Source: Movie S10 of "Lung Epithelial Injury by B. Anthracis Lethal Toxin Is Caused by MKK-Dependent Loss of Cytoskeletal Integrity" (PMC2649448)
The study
The authors treat cultured human airway epithelial cells with lethal toxin (LT: protective antigen plus lethal factor, a protease that cleaves most MAP kinase kinases, MKKs) and examine cell shape, cytoskeleton, barrier function and movement. They also make cells expressing MKK mutants that the toxin cannot cleave.

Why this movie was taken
It belongs to a set of four comparing untreated and LT-treated SALE cells (an immortalized human lung epithelial line) that express either EGFP alone or non-cleavable MKK1/2 with EGFP. This one shows the EGFP-only control line after 24 h of LT (1 µg/ml of each component). Cells were on collagen-coated coverslips, starved for 3 h before toxin treatment, then given medium with growth factors all around just before filming. Single panel, bright field, greyscale, 20× objective; EGFP fluorescence is not shown. One image every 30 s for 40 min; the printed clock runs from 00 to 40. Scale bar 20 µm.

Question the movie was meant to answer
How do the shape, edges and position of an LT-treated control cell behave over time after growth factor stimulation?

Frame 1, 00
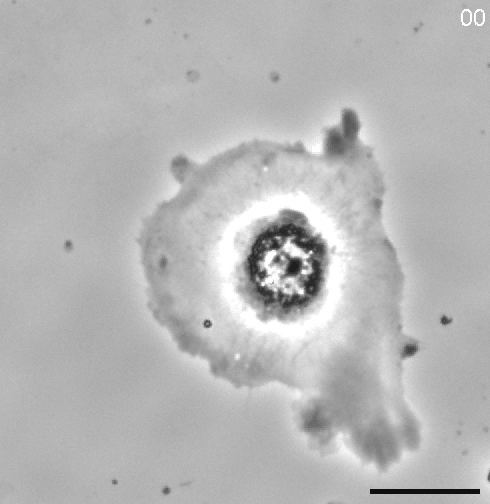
This is a single human airway epithelial cell, crawling or spread alone on collagen. Its thick central body holds the nucleus and granular, vesicle-rich cytoplasm, and the bright halo around it is partly an optical effect of that thickness. A thin lamella surrounds the body. In such cells, growth factor receptors normally activate Rac and PI3-kinase, so Arp2/3-nucleated actin pushes out lamellipodia, while MKK–ERK, p38 and JNK signalling helps tune protrusion, adhesion turnover and rear contraction. Polarised migration needs one front to win and the opposite side to release.

Lethal factor should have cleaved most MKKs during the 24 h of toxin, and EGFP alone offers no rescue. Growth factor now arrives from all sides, so the test is whether the cell can still protrude, choose a front and move.

At the start the cell is well spread, roughly 50 by 65 µm, so its adhesion is not lost. The lamella surrounds the body on nearly all sides, with faint radial striations that are probably actin bundles or folds. Dense, thickened tabs, probably ruffles or small lobes, sit at several separate places on the edge, and the largest lobed extension lies on one side. That suggests several competing protrusions, but one frame cannot show which are advancing or retracting.

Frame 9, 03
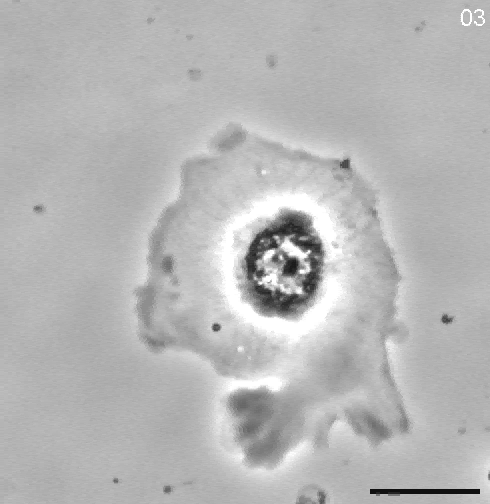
The cell can still build protrusions quickly, but it has not turned them into net movement. From the side of the large lobed extension, a thin fan spreads sideways about 13 µm in 3 minutes, then thickens into dark folds. That sequence fits actin-driven lamellipodial growth, probably through Rac and Arp2/3, followed by ruffling where the sheet adheres poorly. So 24 h of toxin has not disabled protrusion, although the movie does not show how completely the MKKs were cleaved.

Growth is offset by local withdrawal: the extension's original tip pulls back about 5 µm, leaving a notch beside the fan, and the paired stubs at the opposite corner shrink to a small remnant. New lobes appear on two other stretches of the margin. The nucleus and body stay in place, so no front has yet won. Earlier I suggested the dense tabs were competing protrusions; several were in fact retracting.

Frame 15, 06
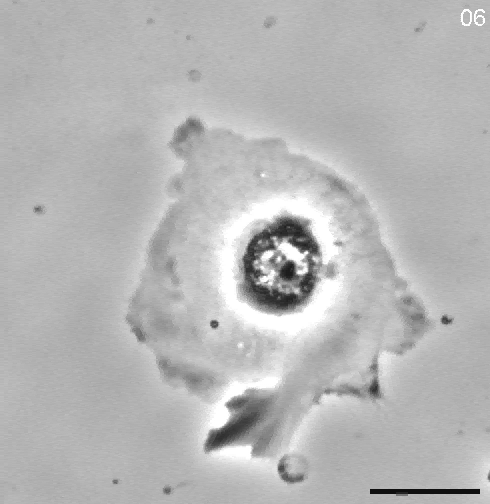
The cell is now dismantling its earlier protrusions while starting others, so protrusion keeps relocating instead of settling into a front. The fan that spread by clock 03 stops widening as a smooth sheet. Its edge caves in between points that hold, and its folds draw together into dark ridges ending in spikes. This suggests that adhesions persist at the tips while actomyosin tension, or loss of actin assembly, pulls back the membrane between them. The extension's original tip withdraws a further 9 µm or so, quickest in the later part of the interval, leaving a thick, dark corner that is probably bunched membrane and cortex.

Meanwhile, the small flank lobe seen at clock 03 grows outward by about 6 µm and darkens into a ruffle, and the margin beside the fan advances. On the far side, one lobe slides along the edge and thickens as a neighbouring corner flattens. The nucleus shifts by less than about 1 µm, so contraction works locally but is not hauling the body. Without untreated cells here, this cannot be pinned on MKK loss.

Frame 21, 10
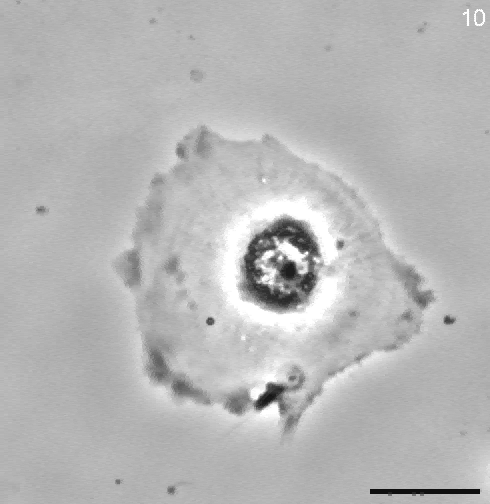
The cell has now pulled in most of its largest protrusion while spreading on the neighbouring flank, so protrusion is again relocating. The collapsing fan holds for about a minute, then withdraws faster and faster, its tip coming in by roughly 12 µm. It leaves a short, dense stub, a pointed remnant and faint threads on the substrate, probably retraction fibres. That acceleration suggests the tip adhesions resisted actomyosin tension, then gave way. A granular body about 5 µm across, already drifting toward the cell before it met the fan's edge, keeps nearly the same heading for about 17 µm onto the lamella. It speeds up as the fan lets go, so retracting membrane may add a pull, but its earlier drift suggests a free body moving in the medium. The thickened corner left by the original tip also smooths into the margin.

Over the same minutes, the flank lamella advances about 6 µm through successive ruffling lobes and fills in beside the retracting stub. The cell can therefore release an old extension, yet its nucleus shifts by less than about 0.5 µm. This remains local remodelling; whether the flank becomes a lasting front is undecided.

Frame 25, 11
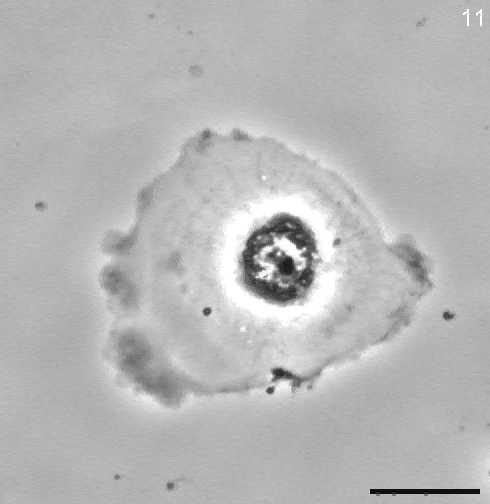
The cell finishes releasing its old extension and pushes hard on the margin to one side of it, its clearest shift of protrusive activity so far. Over about two minutes that flank advances roughly 7 µm. It first extends a thin sheet, then thickens into dense, blurred lobes, which fits Arp2/3-driven lamellipodia lifting into ruffles. The next lobe along gains about 3 µm, but a notch stays between them, and the corner across the cell also swells. Protrusion is therefore biased, not yet unified.

The pointed remnant recoils about 9 µm, leaving a compact stub and a small dark fragment on a thread, so its last adhesions have probably yielded. The granular body that drifted in from the medium continues about 10 µm toward the nuclear region and is lost in the bright halo there, while a nearby granule moves only about 1 µm. A free body passing above the cell would explain this better than uptake, although its depth cannot be judged. Against substrate debris, the nucleus stays put.

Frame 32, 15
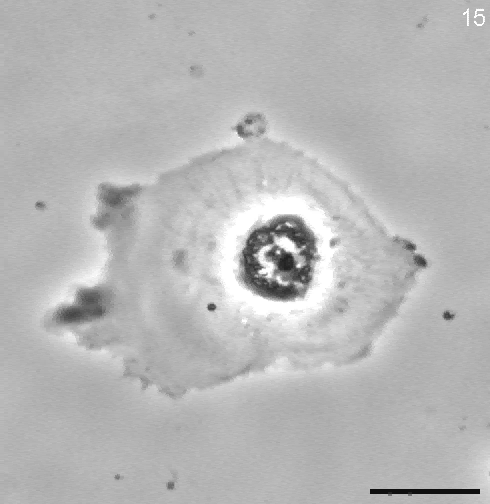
The cell concentrates protrusion into two separate outgrowths on the active flank, but its nucleus shifts by less than about 1 µm, so it still has no effective front. Where a notch separated the flank lobes, the middle lobe merges with its neighbour. From there the cell drives out a pointed extension about 11 µm long, which condenses into a dense ruffle. The other lobe slides along the margin and joins a smaller one, while the edge between the outgrowths stays concave. Below the extension, the former broad ruffle thins to a spiky border, probably held by residual adhesions, so dense ruffling has shifted along the margin as well as outward. Elsewhere, the upper corner withdraws about 4 µm, the opposite tip compacts into dark knobs and the old stub is absorbed.

A round, granular body emerges on the far side of the nuclear region and travels about 14 µm outward, past the margin. Its size and heading match the body that entered from the old extension, so this is probably the same free body, having passed above the cell.

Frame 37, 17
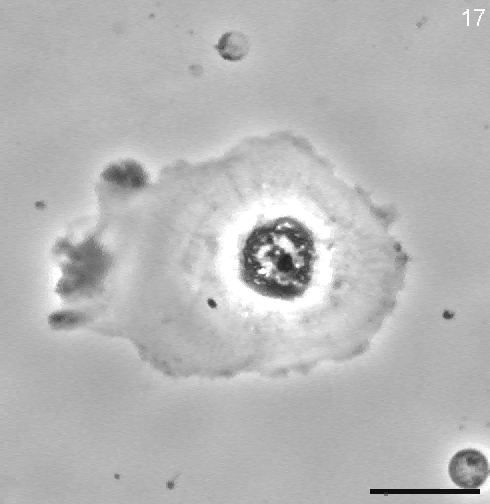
The cell opens a third protrusion in the gap between its two outgrowths, so the active flank now pushes along more of its length. A thin sheet first spreads from the notch beside the pointed extension, then thickens within about a minute into a broad, dense ruffle. This carries the formerly concave edge out by roughly 10 µm, probably through fresh Arp2/3-driven assembly followed by lifting where adhesion is weak. As it grows, the pointed extension thins to a stub, and the other lobe rounds up and shifts about 4 µm along the margin.

Elsewhere the cell loses its corners: the spiky border pulls in about 3 µm and smooths, and the opposite tip withdraws about 3 µm while the straight edges beside it bulge and ruffle. The nucleus still shifts less than about 0.5 µm, so the bias has not become movement.

The granular body drifts about 15 µm farther from the cell, then comes to rest there, and a second, larger round body enters the field. Both behave like free bodies settling out of the medium.

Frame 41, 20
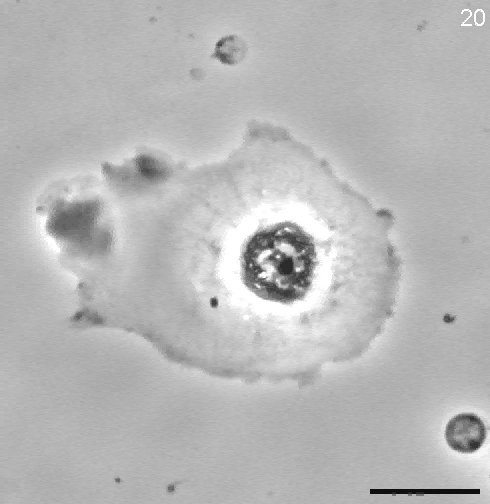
The cell's active protrusion now travels sideways along the margin, like a lateral wave, instead of deepening into a stable front. Within about two minutes the broad ruffle shifts roughly 8 µm away from the old pointed extension. A thin sheet appears at its forward side and folds into the dense ruffle, then another sheet spreads beyond, reaching debris that had lain well clear of the cell. Probably Rac–Arp2/3 assembly keeps igniting the neighbouring edge while the sheet lifts before adhesions mature.

Behind this wave the edge collapses: the ruffle's former base thins and withdraws about 4–5 µm, the old extension's stub shortens by about 4 µm, and the spiky border smooths inward. The other lobe slides a similar distance, leaving a pointed remnant that is probably still anchored. A small new ruffle rises on another corner while the opposite tip retracts slightly.

The nucleus stays fixed relative to substrate debris, so this vigorous turnover still produces no translocation.

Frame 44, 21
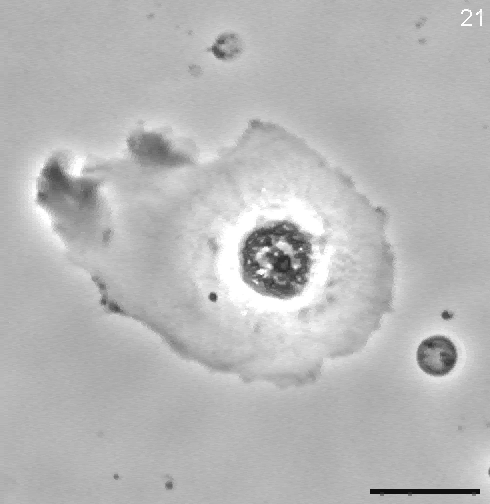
The cell keeps its ruffle travelling sideways, supporting the lateral-wave reading. In about 90 seconds the dense part moves some 6 µm farther along the margin and condenses into a thick fold at its forward end, but reaches little farther from the nucleus. Probably actin assembly keeps relighting the neighbouring edge while the ruffle folds up before it can adhere and pull.

Behind it, the membrane flattens into a smooth, straight border. The old extension's corner draws in about 5 µm and leaves dark, knobby remnants, suggesting that contraction has overcome its last adhesions. The neighbouring lobe broadens as its pointed remnant disappears, and thin lamella fills part of the gap between the two ruffles. Elsewhere the upper ruffle shrinks to a point while a small lobe widens on the far margin.

The nucleus still holds its place against substrate debris. The round body crossing the medium moves about 14 µm as its interior turns, so it is probably a free-floating dead cell or fragment.

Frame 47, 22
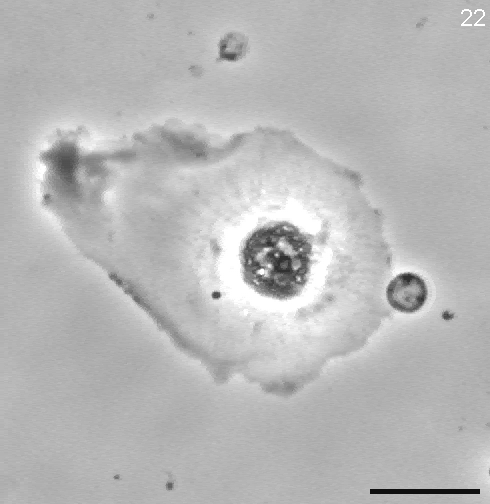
The cell keeps sweeping its protrusions around the edge, and its two main ruffles draw closer without clearly joining. The dense fold of the larger ruffle shifts another 3–4 µm or so around the end of the cell, while its base thins into a smooth border. The neighbouring ruffle spreads about 5 µm in the same sense along the edge, ending in a curved fold. Thin sheet fills much of the notch between them, and a dark strand, probably folded membrane, reaches from the larger ruffle toward its neighbour. This fits local reignition of actin assembly at the advancing side of each ruffle, with membrane lifting behind it.

Elsewhere, the knobby corner draws in about 3 µm and straightens, probably under actomyosin tension, and small ruffles thicken on the opposite margins. The nucleus stays put, so these protrusions still do not pull the body.

The round body drifts about 13 µm to the cell margin, passing debris without displacing it, which supports free floating above the substrate. Its contact explains no visible edge response.

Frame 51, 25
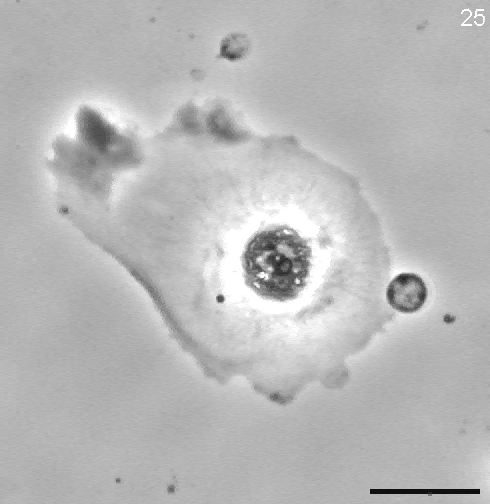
The cell carries both main ruffles on around its edge as separate protrusions. In about two minutes the larger ruffle's dense zone relocates roughly 8 µm. A thin curled sheet first rises beyond the margin, then darkens into a tall fold as the old one fades. That sequence favours fresh actin assembly next door, probably Rac–Arp2/3-driven, over one fold simply sliding. The neighbouring ruffle moves about 7 µm in the same sense and splits into two clumps. The dark strand shortens back into the larger ruffle, leaving a narrow smooth border between the two.

Behind the wave, the trailing corner retreats about 3–4 µm and carries with it the debris particle that the ruffle reached at clock 20, so the membrane there grips the particle while it slides over the collagen. The long border bows inward by about 3 µm into a smooth arc, probably under actomyosin tension between anchored ends. A small rounded lobe emerges on the opposite margin. The nucleus still holds its place against fixed debris.

The round body has stopped at the cell margin, so it is probably caught or stuck there and no longer floating freely.

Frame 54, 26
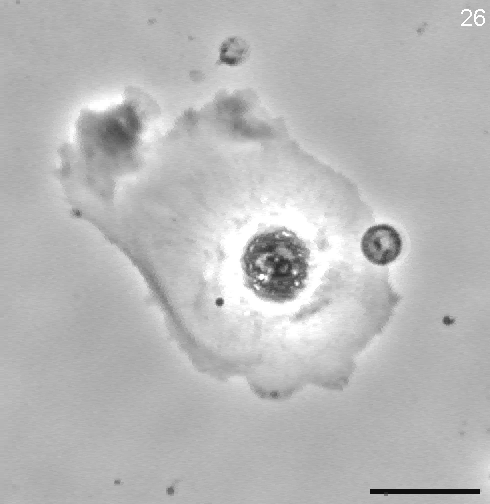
The cell keeps relaying both ruffles around its edge in the same sense, so the lateral wave continues without yielding a front. Over about 90 seconds, the larger ruffle's dense zone relocates roughly 5 µm toward its neighbour as a thin curled sheet rises ahead of it. The neighbouring ruffle spreads 3–4 µm onward into smooth margin while its trailing clump shrinks to a small knot. This again fits actin assembly restarting next door as the older folds disperse.

Behind the larger ruffle, the trailing corner draws in about another 2 µm with the debris particle still attached, probably under actomyosin tension. Across the cell, the rounded lobe flattens into a broader tab. The nucleus stays fixed relative to debris.

The round body first holds still, then accelerates about 10 µm along and over the margin, its interior turning, so it was not firmly stuck as I suggested. It is probably rolling in medium flow, although tugging by the cell surface cannot be excluded. A pointed corner shows where it sat, perhaps simply uncovered.

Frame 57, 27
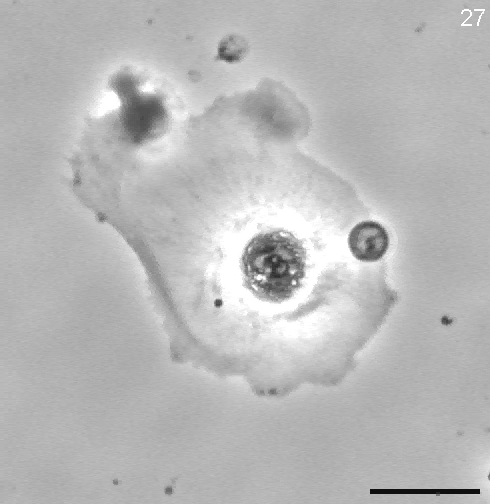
The cell keeps relaying both ruffles around its edge in the same sense, but the larger one is now folding up into a compact mound. Over about 90 seconds its dense zone shifts roughly 5 µm and contracts, while a thin projection beyond the margin thickens into a dark knob. Probably the sheet has lifted off the collagen and is collapsing upward and inward, so it can exert little traction. The neighbouring ruffle instead spreads a broad sheet about 5 µm onward, and its trailing knot disappears into smooth margin.

Behind the wave, the trailing corner and the debris particle on it retreat about 4–5 µm, faster than before, and the adjoining end of the cell narrows. Its adhesions to collagen are probably yielding to actomyosin tension while the membrane still holds the particle. A small pointed lobe also emerges on the long border. The nucleus stays fixed relative to fixed debris, so even this release does not advance the body.

The round body steps about 2 µm inward over the lamella, then nearly stops. This favours partial surface contact over free rolling, although flow remains possible.

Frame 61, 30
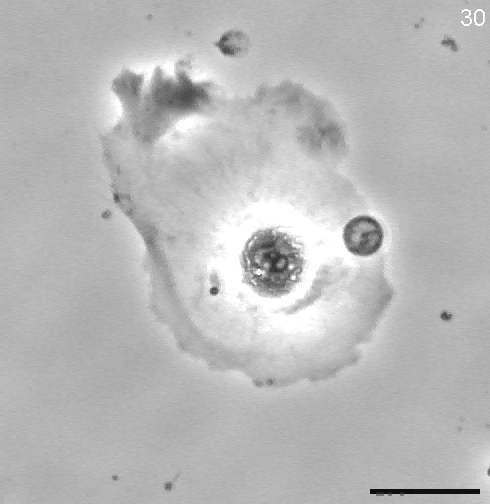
The cell keeps relaying protrusion around its edge while pulling in the corner behind, still without a front. In about two minutes the larger ruffle's dense zone moves roughly 7 µm toward its neighbour and opens into several jagged folds, though the original outer knob stays in place. My earlier idea that this ruffle was collapsing into a mound was therefore premature: actin assembly is probably restarting beside folds that remain. The neighbouring ruffle's dense zone shifts nearly 10 µm in the same sense, breaking into patchy clumps as its margin spreads over new substrate.

Behind the wave, the knobby corner withdraws about 8 µm, faster in the second minute. The edge lets go of the debris particle it has dragged about 12 µm since clock 20, and the particle stays behind on the substrate as the cell moves off it. This fits adhesions yielding to actomyosin tension. On the adjoining long border, the pointed lobe flattens into a thin rim.

The nucleus moves less than about 0.5 µm relative to debris, so neither spreading nor release shifts the body. The round body moves only about 1 µm, favouring surface contact.

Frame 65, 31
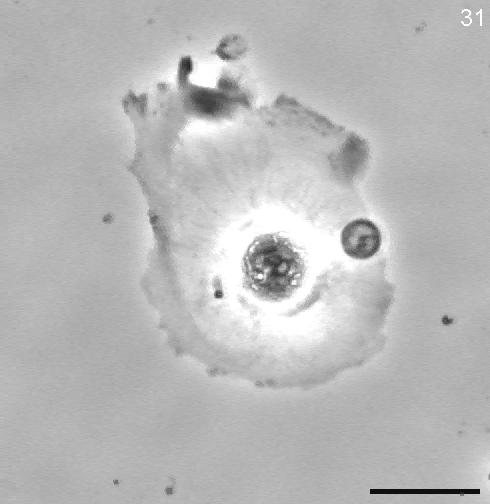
The cell tightens both ruffles as it relays them in the same sense, while the end behind them is pulled in faster. Over about two minutes the larger ruffle's dense zone shifts some 4 µm toward its neighbour and its jagged folds gather into one compact mass. A faint curl at its rim thickens into a stalk about 6 µm long, probably a lifted sheet folding on itself. New thin membrane then rises just ahead and darkens, again favouring actin assembly restarting next door. The neighbouring ruffle's clumps merge and move about 6 µm onward, leaving a straight rim with narrow parallel folds.

Behind the wave, the trailing corner withdraws about 7 µm, accelerating, and the dark knobs on the long border move in about 6 µm. The original outer knob also withdraws about 3 µm and shrinks, so it was only a temporary anchor. Adhesions are probably yielding to actomyosin tension, yet the nucleus stays fixed against debris.

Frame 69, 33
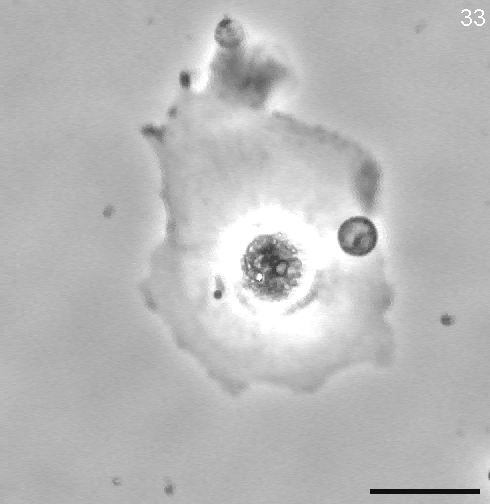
The cell's larger ruffle stops being a compact fold and opens into a broad sheet, while the side behind it is still drawn in. In the first half-minute the old fold fades as membrane just ahead darkens, again favouring restarted actin assembly over a sliding fold. The new ruffle then expands outward and onward, its centre moving about 8 µm and its blurred look suggesting it is lifted above the collagen. It reaches the debris body outside the cell, which is the granular body that crossed the cell earlier and has rested there since clock 17. That body shifts some 3 µm outward, probably pushed by the sheet. The earlier stalk shrinks to a knob.

The neighbouring ruffle relays about 5 µm along the edge toward the round body, leaving a smooth, rounded rim. Behind the wave, the trailing corner withdraws about 6 µm and the long border several micrometres, probably under actomyosin tension. Small pointed lobes, about 3 µm at most, scallop the opposite margin, so protrusion remains scattered. The nucleus shifts by no more than about 0.5 µm: still no translocation.

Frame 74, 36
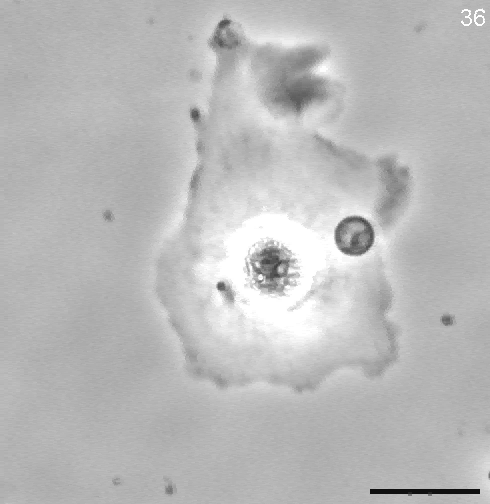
The cell relays both ruffles onward, and this time flat membrane remains behind the larger one. In about two and a half minutes that ruffle's dense zone shifts some 8–9 µm away from the debris body and opens into fan-like folds with a thin curled rim, probably from renewed actin assembly. Thin lamella still reaches the debris body, which barely moves, so part of this protrusion has probably adhered, qualifying my view that these sheets simply lift and collapse. The neighbouring ruffle pushes its edge out about 5–6 µm beside the round body and broadens, while the border between the ruffles straightens.

Behind the wave, the trailing corner withdraws about 13 µm, fastest in the first minute, then merges into a smooth border. Early adhesion release followed by actomyosin shortening would explain this. The dark knob moves in 6–7 µm and the lower flank's tab smooths away.

The cell thus reshapes into a taper toward the debris, yet the nucleus keeps its place: its outline has shifted without net translocation.

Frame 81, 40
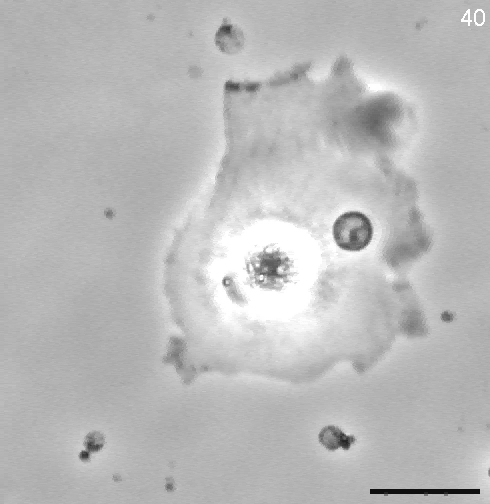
The cell ends the movie still relaying ruffles along its active flank, while the taper that reached the debris body lets go. Contact lasts until about clock 38, the tip first darkening into a knob, then detaching and withdrawing roughly 6–7 µm in all, fastest at the end. It leaves a blunt edge with dark thickenings, and the debris body barely moves. The adhesion I inferred at clock 36 was therefore weak or short-lived. The long border behind also draws in about 5 µm and smooths, probably under actomyosin tension.

Meanwhile, the larger ruffle relocates about 15 µm onward and the concave border beside it fills out. The neighbouring ruffle moves about 11 µm past the round body, which stays put. Separate ruffles rise on the lower flank and at the opposite corner, probably from fresh Arp2/3-driven assembly.

The nucleus shifts less than about 1 µm against substrate debris. Over 40 minutes it has drifted only about 3–4 µm, so this toxin-treated cell protrudes and retracts vigorously with almost no translocation; attributing that to MKK cleavage needs the untreated and rescued cells.

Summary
In this epithelial cell, actin assembly, probably driven by growth factors through Rac and Arp2/3, pushes out thin sheets. Adhesions hold these sheets to collagen and actomyosin pulls back what adheres poorly. Moving requires one front to persist while the opposite side lets go.

At clock 00 the cell is well spread, with protrusions at several places. By 11 it has pulled in its largest extension, and ruffles grow on another flank. From then on dense ruffling creeps along the margin, at first through merging lobes and a pointed extension. From 17 to 20 it opens into a broad ruffle, relayed as new sheet forms ahead of old folds. It continues in the same sense through 22, 30 and 40, with a second ruffle ahead of it. The edge behind withdraws, including a 12–13 µm corner retraction by 36. It also drags a debris particle about 12 µm before dropping it near 29, and a brief contact with a larger debris body lets go after 38.

The spread area stays near 2,200 µm² wherever it could be outlined, so extension and withdrawal balance. The nuclear region drifts only about 3–4 µm in all, roughly half of it in the first 10 minutes.

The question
Partly. This LT-treated control cell stays spread, but its outline changes from broad with a lobed extension (00), to a taper (22), to a blunt-ended trapezoid (40). Its edges are highly active: sheets extend, lift into ruffles and withdraw, and the main ruffle circulates around the cell. The centre of the outline swings about 12 µm to one side by 20 and has come back by 40, while the nucleus barely moves, because protrusion never becomes a lasting front; frames 00, 11, 22, 30 and 40 show this against fixed debris.

The companion movies give scale. The untreated EGFP cell (Movie S9) elongates behind one broad front, and its nucleus travels about 33 µm. The nucleus of the LT-treated cell with non-cleavable MKK1/2 (Movie S12) travels about 16 µm. This fits a motility block that depends on MKK1/2 cleavage, but each is one cell. This movie alone cannot show that cause, or what growth factor changed, because it has no pre-stimulus frames and does not measure cleavage.

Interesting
First, dense ruffling sweeps about 170° around the cell from 11 to 40, roughly 6° per minute, and the last 100° from 22 runs at about 3 µm/min. The second ruffle keeps ahead of it, and the first fan (00 to 03) spread in the same sense. This could be a self-propagating Rac, PI3-kinase and actin wave that lacks polarity cues to stop it. In PC-3 cells, Rac-induced sheet extension needs PI3-kinase but peripheral ruffling largely does not (PMC4029798), so the two steps may separate here. I am confident of the motion, not the mechanism. Image Rac and PIP3 reporters with inhibitors, and count waves in all four conditions.

Second, the round body on the lamella and the small dark granule beside the nuclear region both move inward from 30 to 40, at about 0.2–0.3 µm/min. The upper cortex may carry them by retrograde actin flow, without traction moving the cell. Confidence is low, since the granule's depth is unknown and free bodies also drift in the medium. Track coated beads and actin speckles, with and without myosin inhibition.

Third, the dark central body narrows from about 14 to 9 µm while its halo spreads inward. The narrowing is steady from about 10, and most of it precedes the blurring of fixed debris near 32, so focus drift alone is unlikely to explain it. The cell centre may be rounding up or thickening, although the spread area does not fall. Confidence is low to moderate. Confocal height measurements would test this.

